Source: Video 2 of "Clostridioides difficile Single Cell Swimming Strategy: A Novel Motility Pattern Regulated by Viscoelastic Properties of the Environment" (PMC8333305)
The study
The authors film live C. difficile, a gut pathogen with flagella around the cell body, under the microscope in media with different physical properties, and analyse the behaviour of individual cells.

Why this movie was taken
It is a high-magnification view of cells in one polymer condition. Strain 630 Δerm is suspended in 10% BHIS (a rich growth broth) in PBS with 3.6% polyvinylpyrrolidone (PVP), a long-chain polymer used to raise the matrix elasticity of the medium. Cells were sealed under a cover slip in an anaerobic chamber; by the general protocol, slides were filmed at room temperature about 15 min later. Single panel, phase contrast, 64x objective, no fluorescent marker or colour code. Camera rate 30 fps; many frames in the file are repeats. The printed clock (top right) runs from 0.000 to 59.759, evidently in seconds. Printed scale bar (bottom left) 2 µm.

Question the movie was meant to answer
Do individual cells move in this medium and, if so, what do their paths, speed, direction and body orientation look like over time?

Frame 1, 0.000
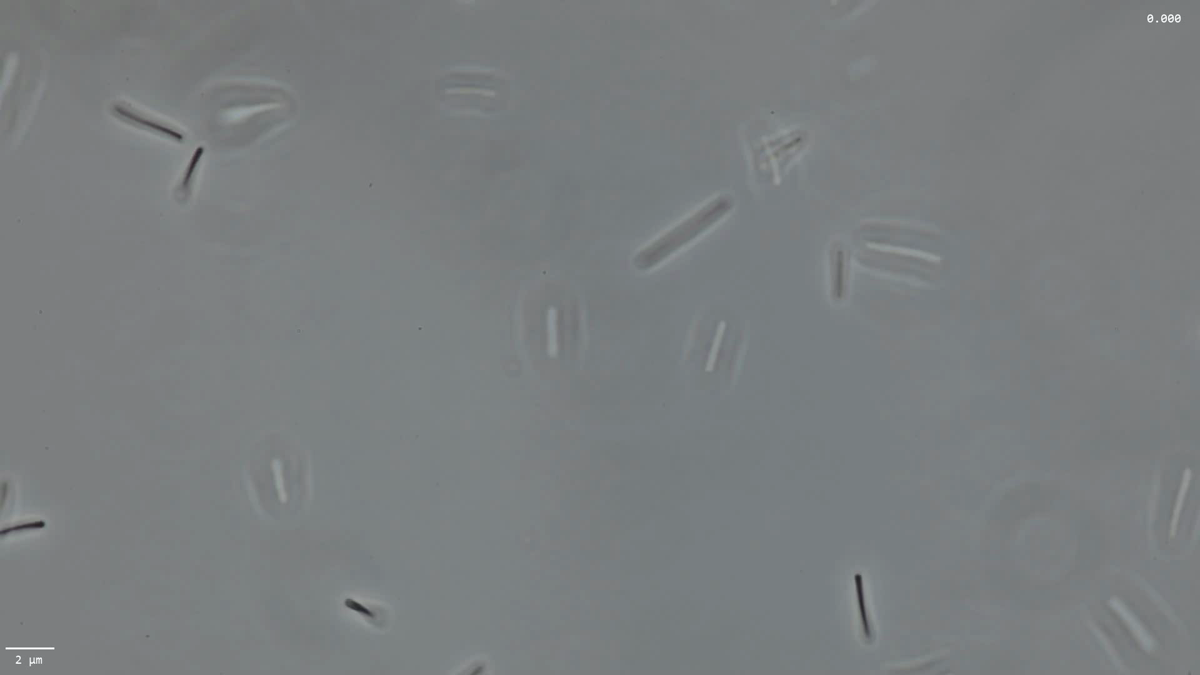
Each rod here is a *C. difficile* cell, an anaerobic gut pathogen that swims with flagella distributed around its body. In peritrichous bacteria generally, membrane motors powered by an ion gradient rotate helical filaments, which can gather into a bundle that pushes the cell along; losing or reversing coordinated rotation can change its heading. Phase contrast does not resolve the filaments here, so flagellar action must be inferred from how the bodies move. PVP adds long, overlapping chains that resist deformation and may give the filaments something elastic to push against, or may simply add drag. The experiment asks which behaviour results, in dilute broth that still supplies some nutrients.

At the start, the cells are sparse, mostly single rods about 2–4.5 µm long by the printed bar, with a few close neighbours and one small crossed cluster. They point in many directions, giving no sign of alignment by a common flow. They occupy several depths: dark, crisp rods lie near focus, bright, haloed ones lie above or below it, and rods sharp at only one end are probably tilted. The cells therefore have room to move in three dimensions, but one frame cannot show whether any is swimming, drifting or stuck.

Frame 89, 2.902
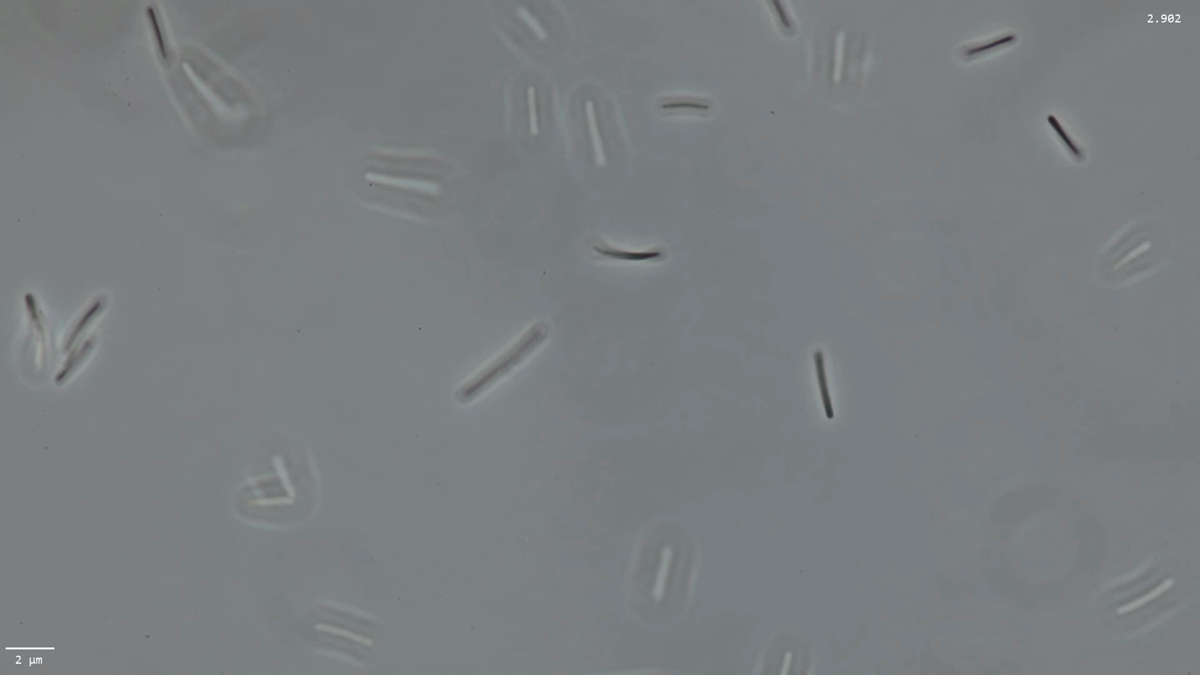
Most cells are swimming. Several followed rods travel about 9–10 µm in 2.9 s, roughly 3 µm/s by the printed bar, along nearly straight paths parallel to their long axes. That is somewhat more than one body length per second. The absolute figure needs care: published median speeds for this species in 3.6% PVP reach 12–13 µm/s [PMC10098170], so the bar may understate distances. Headings differ, and two rods pass side by side in opposite directions without visibly deflecting, which rules out a shared flow. Diffusion would not carry rods this size so far so directly. The steady, body-aligned thrust fits flagella coordinated at the trailing pole, with PVP perhaps helping by damping body wobble, as reported in *E. coli* in polymer solutions [PMC4938119].

Depth changes too: one dark rod loses focus leading end first, so it is probably pitching out of the focal plane. Another pivots through an end-on view with little lateral progress, its blurred pole staying in place, so it is probably held there. A further cell stays put, perhaps stuck to glass, while a swimmer reaches it. The initial crossed cluster was at least partly transient, since two rods separate and swim away.

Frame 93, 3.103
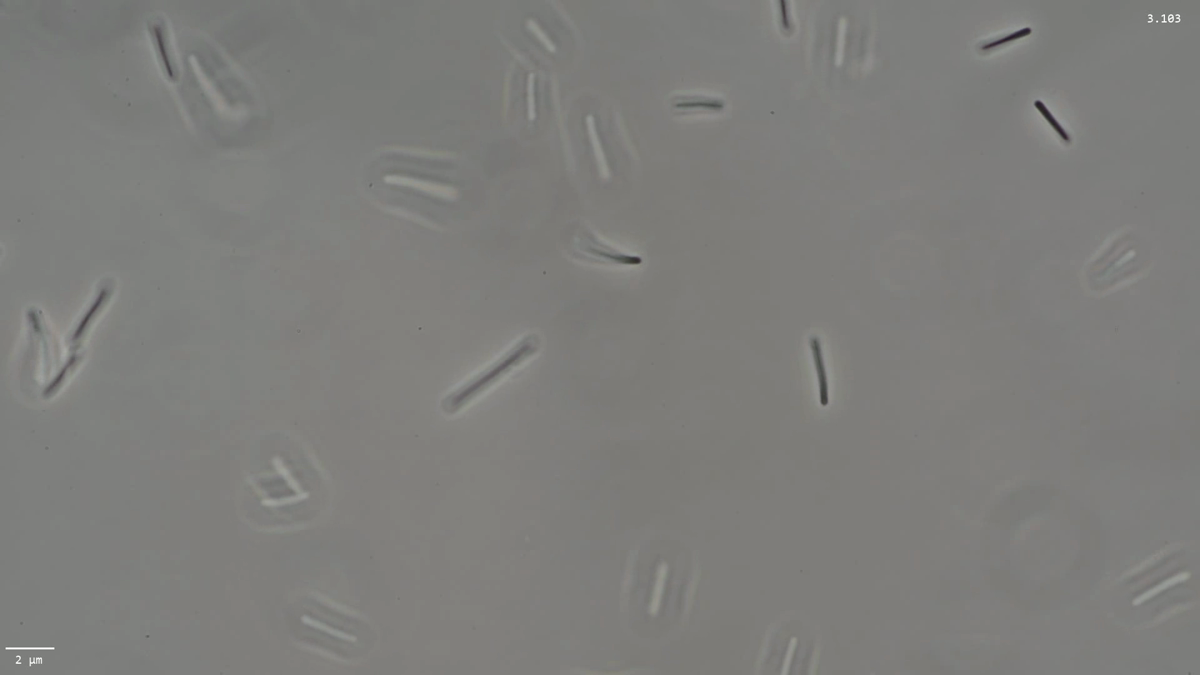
The cells keep swimming without a visible pause or reversal. Over 0.2 s most advance about 0.5–0.8 µm along their long axes, roughly 2.5–4 µm/s, close to the 2.9-s average. That agreement suggests few stops or back-and-forth runs, so the flagella probably keep pushing from one pole against the medium's drag. At this size viscosity overwhelms inertia, so a bacterium would stop almost at once, in far less than its own length, if thrust ceased. Frames 0.1 s apart could still miss fast wobble or brief motor changes.

In the small group, two side-by-side rods slide apart in opposite directions while a third swims in toward them, so this is passing traffic rather than firm adhesion. The pitching rod continues forward, its front more blurred while its rear stays sharp, consistent with swimming out of the focal plane. Another swimmer moves alongside the nearly stationary cell without stopping, probably at a different depth; that cell's slight pivot hints at attachment by one pole.

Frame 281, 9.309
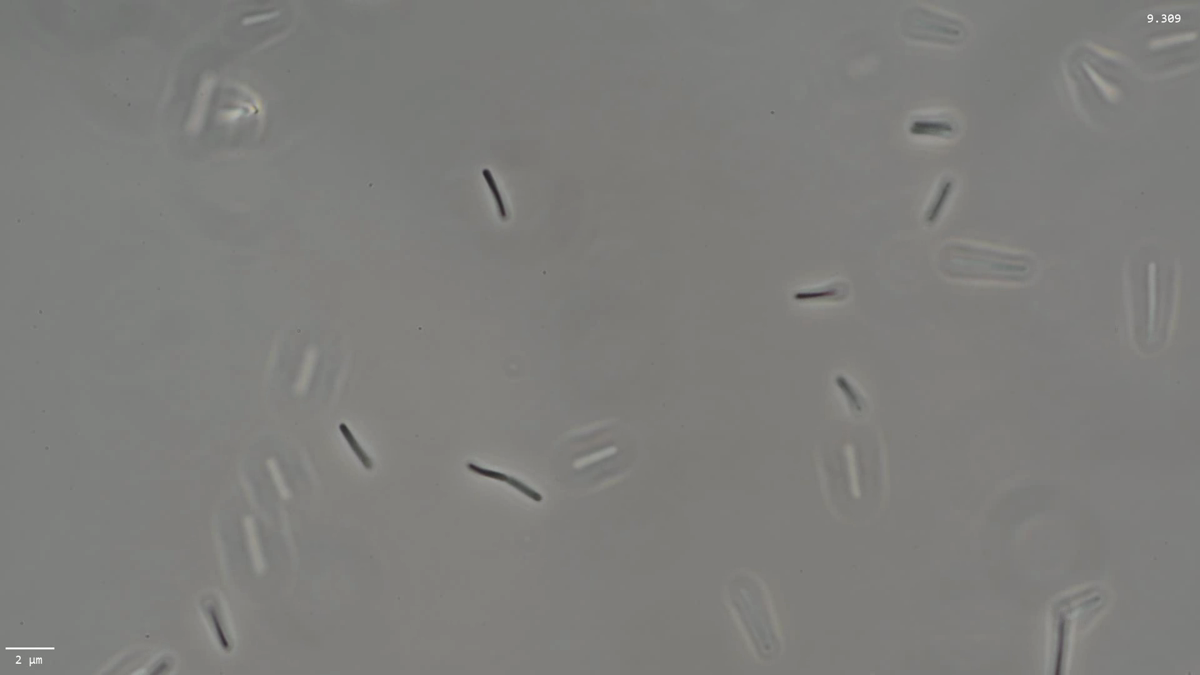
Thrust now holds its direction for seconds at a time, carrying cells many body lengths. One short rod advances about 4 µm in each of four successive seconds, roughly 16 µm in all, on a nearly straight line. A longer rod covers about 17 µm in 5 s at 3–3.5 µm/s, on a different heading. Neither turns or doubles back, and free swimmers elsewhere show no clear pause or reversal at 0.1-s resolution. The flagellar motors probably keep one rotation state while drag sets a steady speed, and elastic support from PVP cannot be judged without a control.

A long, bent rod also keeps its course at about 4 µm/s while its outline shifts between a bow, a shallow S and a kink. A bent body rolling against its turning flagella would look like this, but flexing, perhaps at a division site, is possible. The cell pivoting on one pole sweeps its free end round a tilted cone, from lying nearly flat through leaning to steep, and is back near the same lean about every 4 s. A slow, recurring sweep about one fixed point strengthens the case for attachment by that pole, probably with its own motors turning it.

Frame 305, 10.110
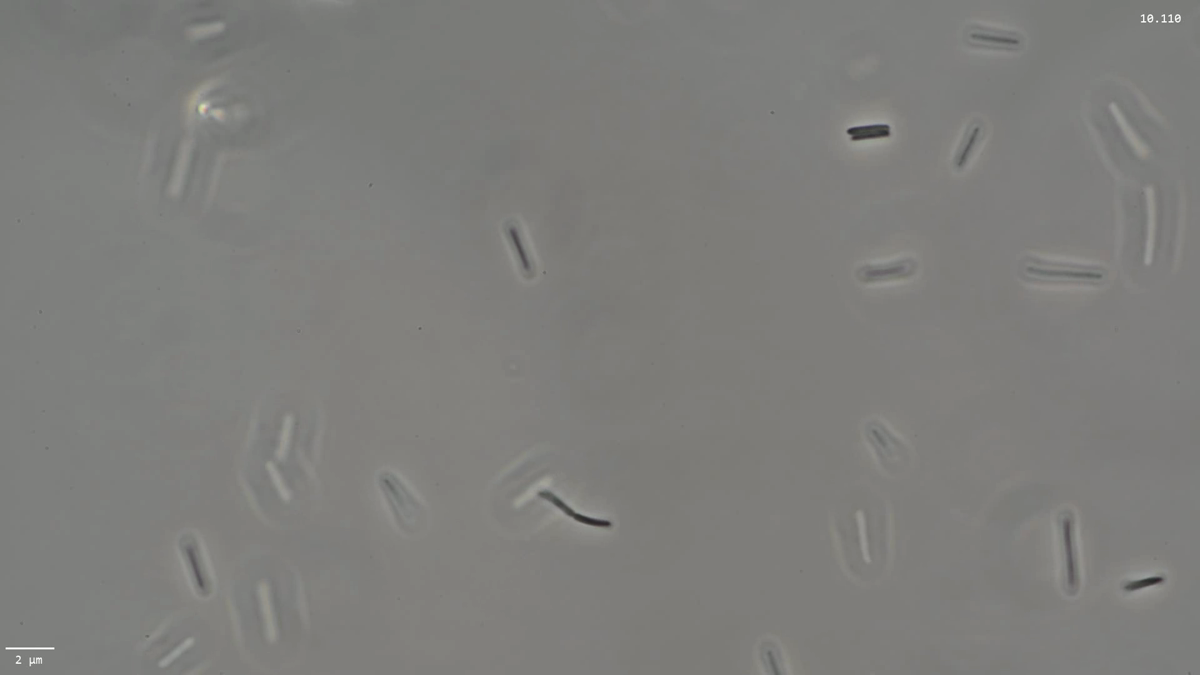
Swimming continues at about 3–4 µm/s with no visible reversal, and this interval gives the clearest sign yet of rotation behind the thrust. Two rods travelling side by side as a unit appear as two bodies, merge into one outline, then separate again over about 0.7 s, while advancing roughly 2.5 µm. The outline narrows and widens smoothly through the merge, as it should if one cell passes over the other while the pair rolls, and rolling is expected if turning flagella make the bodies counter-rotate to balance torque. That would be about half a turn. The bent rod's shifting outline fits the same explanation.

A neighbouring rod yaws by roughly 25° and swings back while its path stays nearly straight. Thus wobble is not fully suppressed, weakening my earlier suggestion about PVP damping.

Two touching rods separate on different headings, so that contact was transient. The poorly advancing cell's visible pole swings from one side to the other, still consistent with pivoting about an attachment at another depth.

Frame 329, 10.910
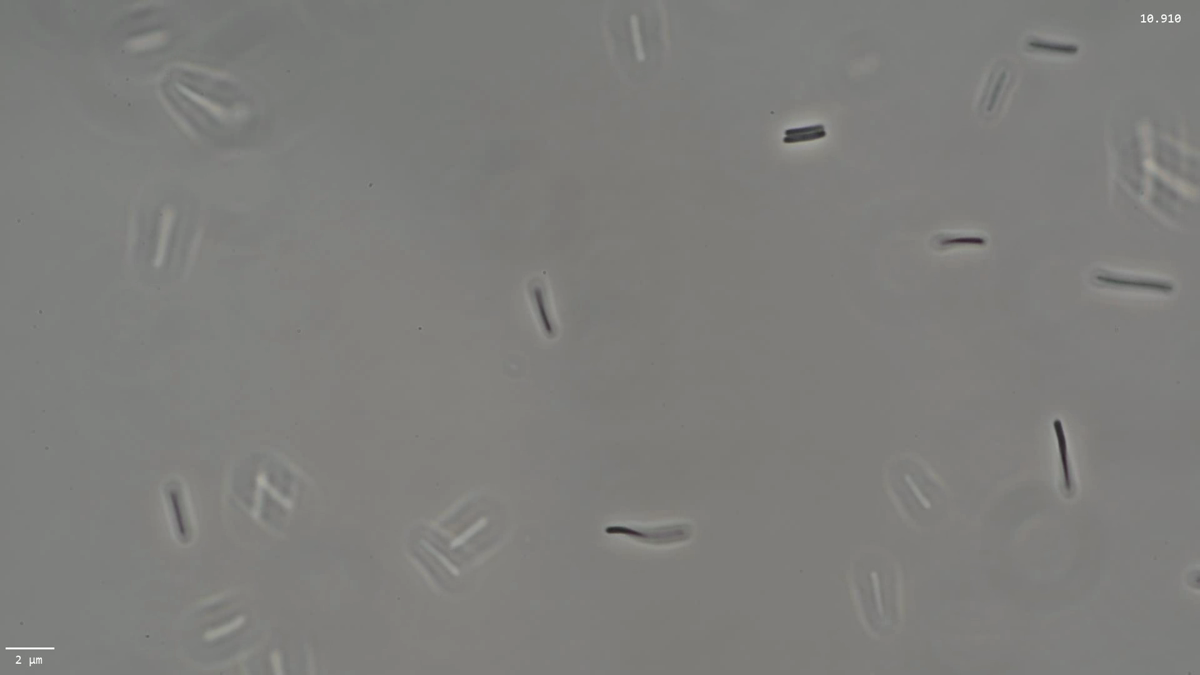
The swimmers hold their thrust at about 3–4.5 µm/s with no visible reversal, and the evidence that their bodies rotate grows stronger. The side-by-side pair goes through the cycle again, from two bodies to almost one outline near mid-interval and back to two, while advancing about 2.6 µm. This merge comes about 0.8 s after the last, and the change between them is smooth, which fits steady rolling better than a chance shift. If each merge is half a turn, the pair rotates about 0.6 times per second.

The yawing rod again swings about 25° and back on a steady course, and its leading end sharpens first as it pitches into focus. Linked yaw and pitch suggest the body sweeps a cone, probably because the flagellar push lies slightly off-axis.

Other swimmers cross in projection without deflecting, probably at different depths, so these encounters do not redirect them. The poorly advancing cell tips from nearly end-on to lying obliquely without leaving its spot, again consistent with one-pole attachment.

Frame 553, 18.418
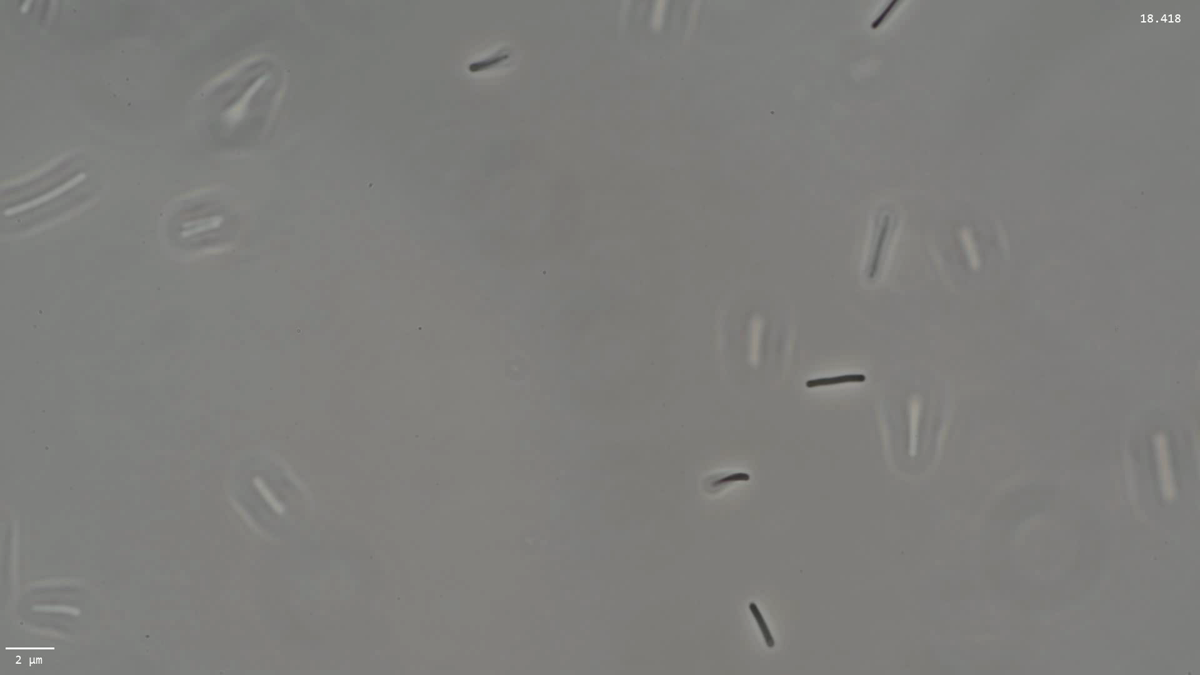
The flagella sustain long runs: the side-by-side pair swims about 25 µm in 7.5 s, roughly 3.4 µm/s, on a nearly straight path and still as two joined bodies. Their union therefore outlasts a chance encounter; surface adhesion or entangled flagella could hold them together. The pair's outline keeps merging and reopening about every 0.8 s while it stays in focus, so it is rolling steadily. Another rod covers about 17 µm in 5 s without an evident turn or reversal.

These runs cross depth. The pair and the bent rod pass from dark and sharp to bright and haloed, while another rod swims into focus, so the projected speeds slightly underestimate true speeds.

Two cells do not advance. One keeps its position and angle for most of the interval after a crossing neighbour leaves, so it is probably stuck to glass, and its stillness argues against bulk flow. The other sweeps its free end round a cone about one spot, returning to a similar lean about every 4 s, though with uneven extent. Its flagella are probably still turning while one pole or a filament is tethered.

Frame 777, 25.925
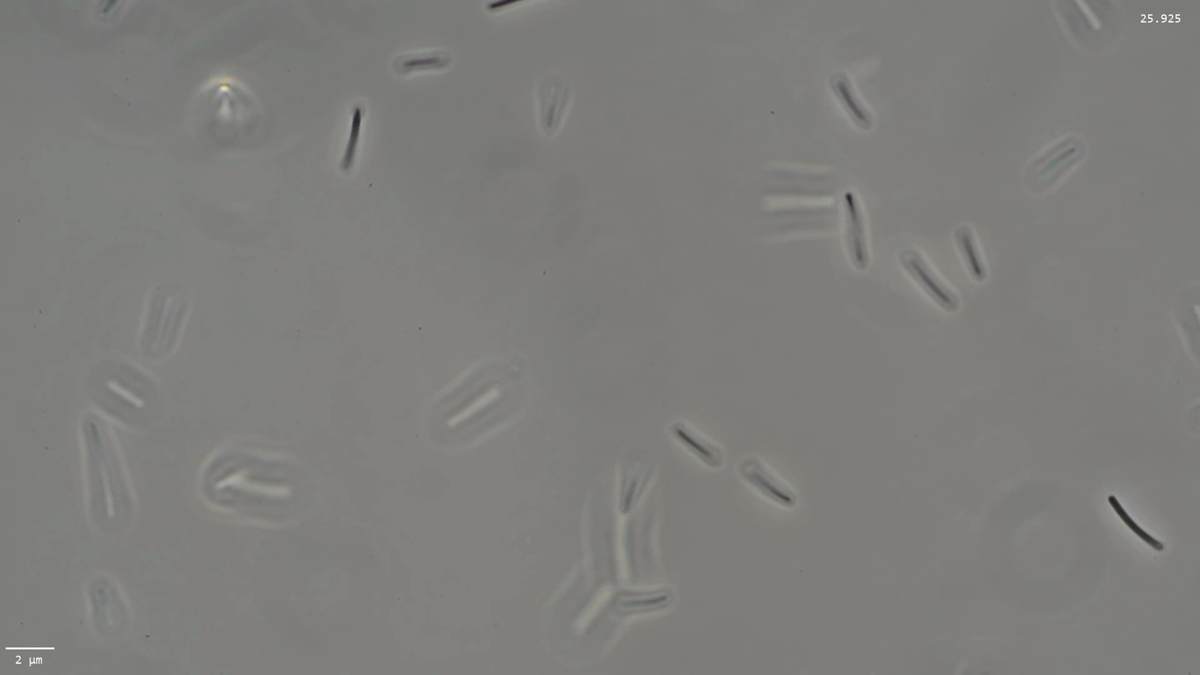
The flagellar motors keep sustained runs going, and these now continue through close encounters. One rod swims about 24 µm in 7.5 s, near 3.2 µm/s, on an almost straight path until it overlaps a non-advancing cell. Another, at about 3 µm/s, passes over the tethered cell while a short rod goes by the other way; neither is captured, and the long rod comes into focus as it leaves, so it is also changing depth.

The encounter below the tethered cell is different. A swimmer meets the stationary rod, forming a V, and afterwards that rod lies at a clearly new angle, slightly displaced, and stays there. Contact or the swimmer's flow probably turned it, so if this is the cell I called stuck to glass, its attachment is not rigid. The swimmer tilts briefly but goes on at about 3.4 µm/s, suggesting its flagella kept pushing through the collision.

The tethered cell still swings through end-on and oblique views in place, probably under its own motors, since its changes continue after the passers-by have left.

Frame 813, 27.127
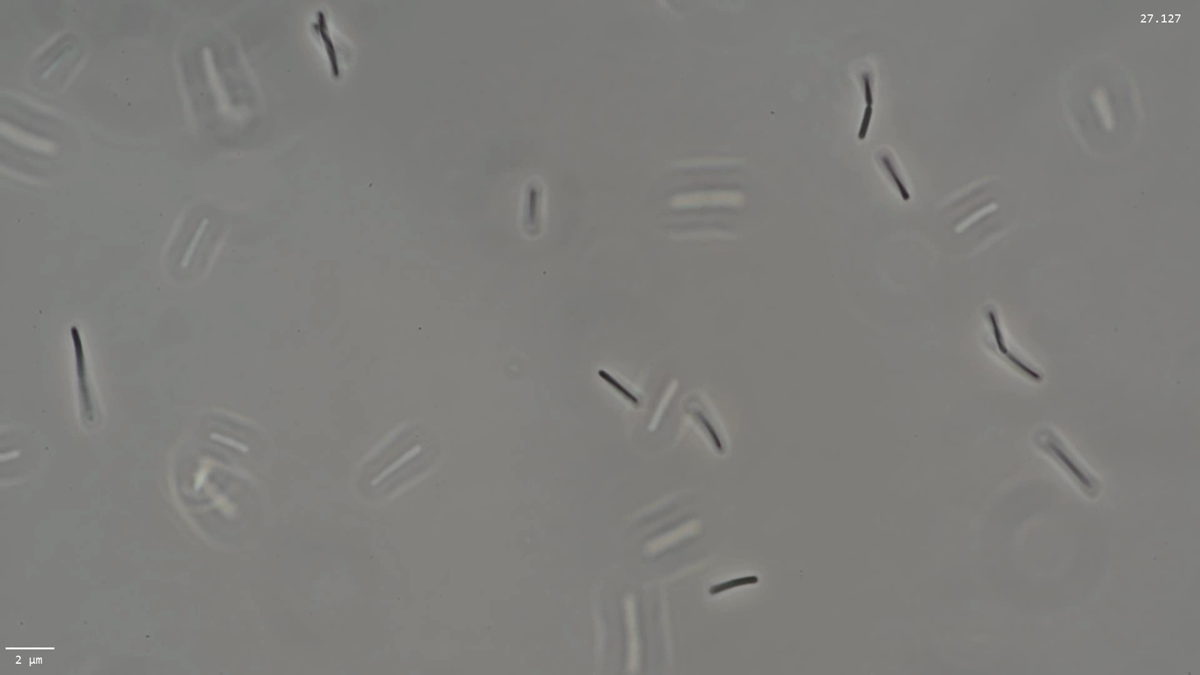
Swimming now includes two encounters in which cells turn each other. Near the tethered cell, a rod running at about 3.3 µm/s meets a shorter one near its leading pole. The short rod swings from nearly crosswise to steeply tilted, while the longer one tips by about 30° and veers the same way. They still overlap at the end, so whether they separate is unknown. In the second, the swimmer that had reached the non-advancing rod end to end stops advancing. Its leading pole stays at the contact while its free rear swings through about 40°, and the rod is turned and tilted with it. Contact probably blocks the swimmer while its flagella may go on pushing, so my earlier remark that encounters do not redirect swimmers holds only for passes at different depths. Elsewhere, rods cross in projection with little deflection.

A longer rod, at about 4.2 µm/s, reveals two segments meeting at a midbody junction, probably a dividing cell or attached daughters. Its bow straightens, then reappears on the opposite side within about 0.6 s, as a half-roll would produce, though hinge-like flexing remains possible.

The tethered cell tips from nearly end-on to oblique over 1.2 s without leaving its spot, as in its earlier sweeps.

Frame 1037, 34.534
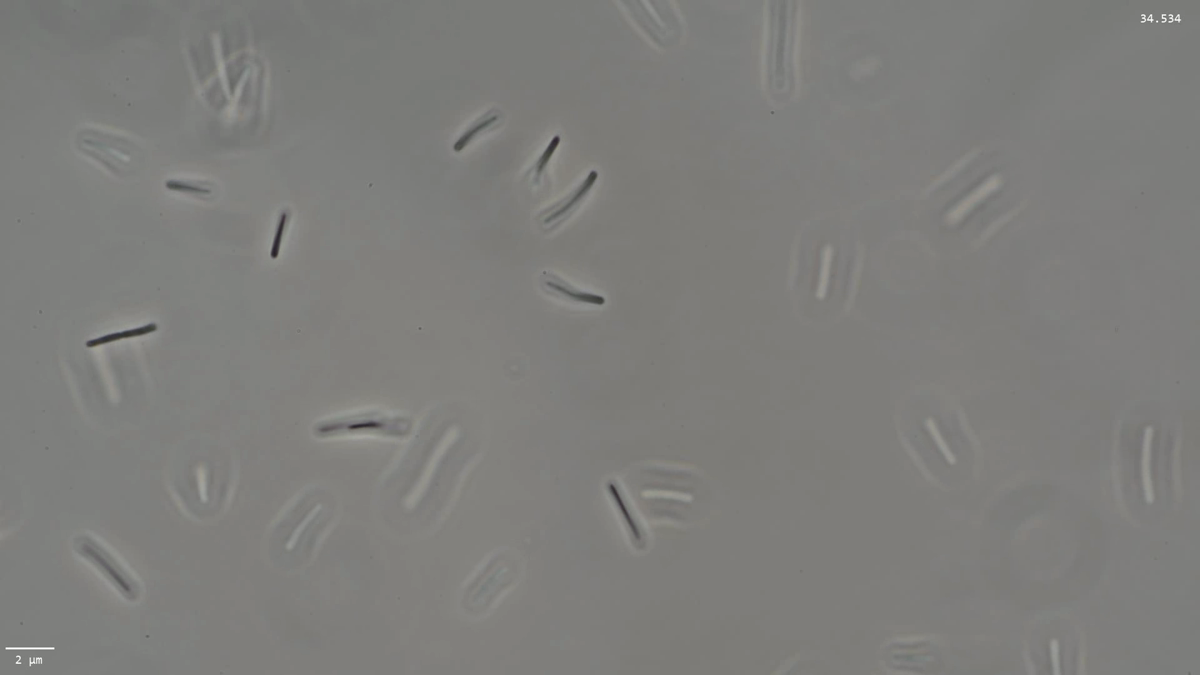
One swimmer now gives the first clear reversal. The rod halted against the non-advancing cell stays there until about 28.4 s, roughly 3 s in all, while both bodies turn. It then swims off at about 3 µm/s with its former rear pole leading and no turn-around, so its flagella have probably re-formed their push at the opposite end. Contact may have triggered this or merely coincided with it. The rod it leaves behind is displaced by about 1.5 µm and turned to a new angle, so its attachment gave way or slid; it then holds its tilt for 5 s.

Most other flagella still drive straight runs, one single rod covering about 16 µm in 4.9 s, but one swimmer follows a clear curve. It consists of two bodies overlapping end to end, probably joined siblings or attached cells. As it passes close to the non-advancing rod, its axis turns by roughly 60° over 2.4 s while it keeps moving at about 3.4 µm/s. Turning without slowing argues against a stop-and-reorient event. Contact may have started the turn, but it continues after the cells separate, so off-axis thrust or drag near the glass is also possible.

The tethered cell pivots about a fixed pole through poses that recur about every 4 s, probably motor-driven turning.

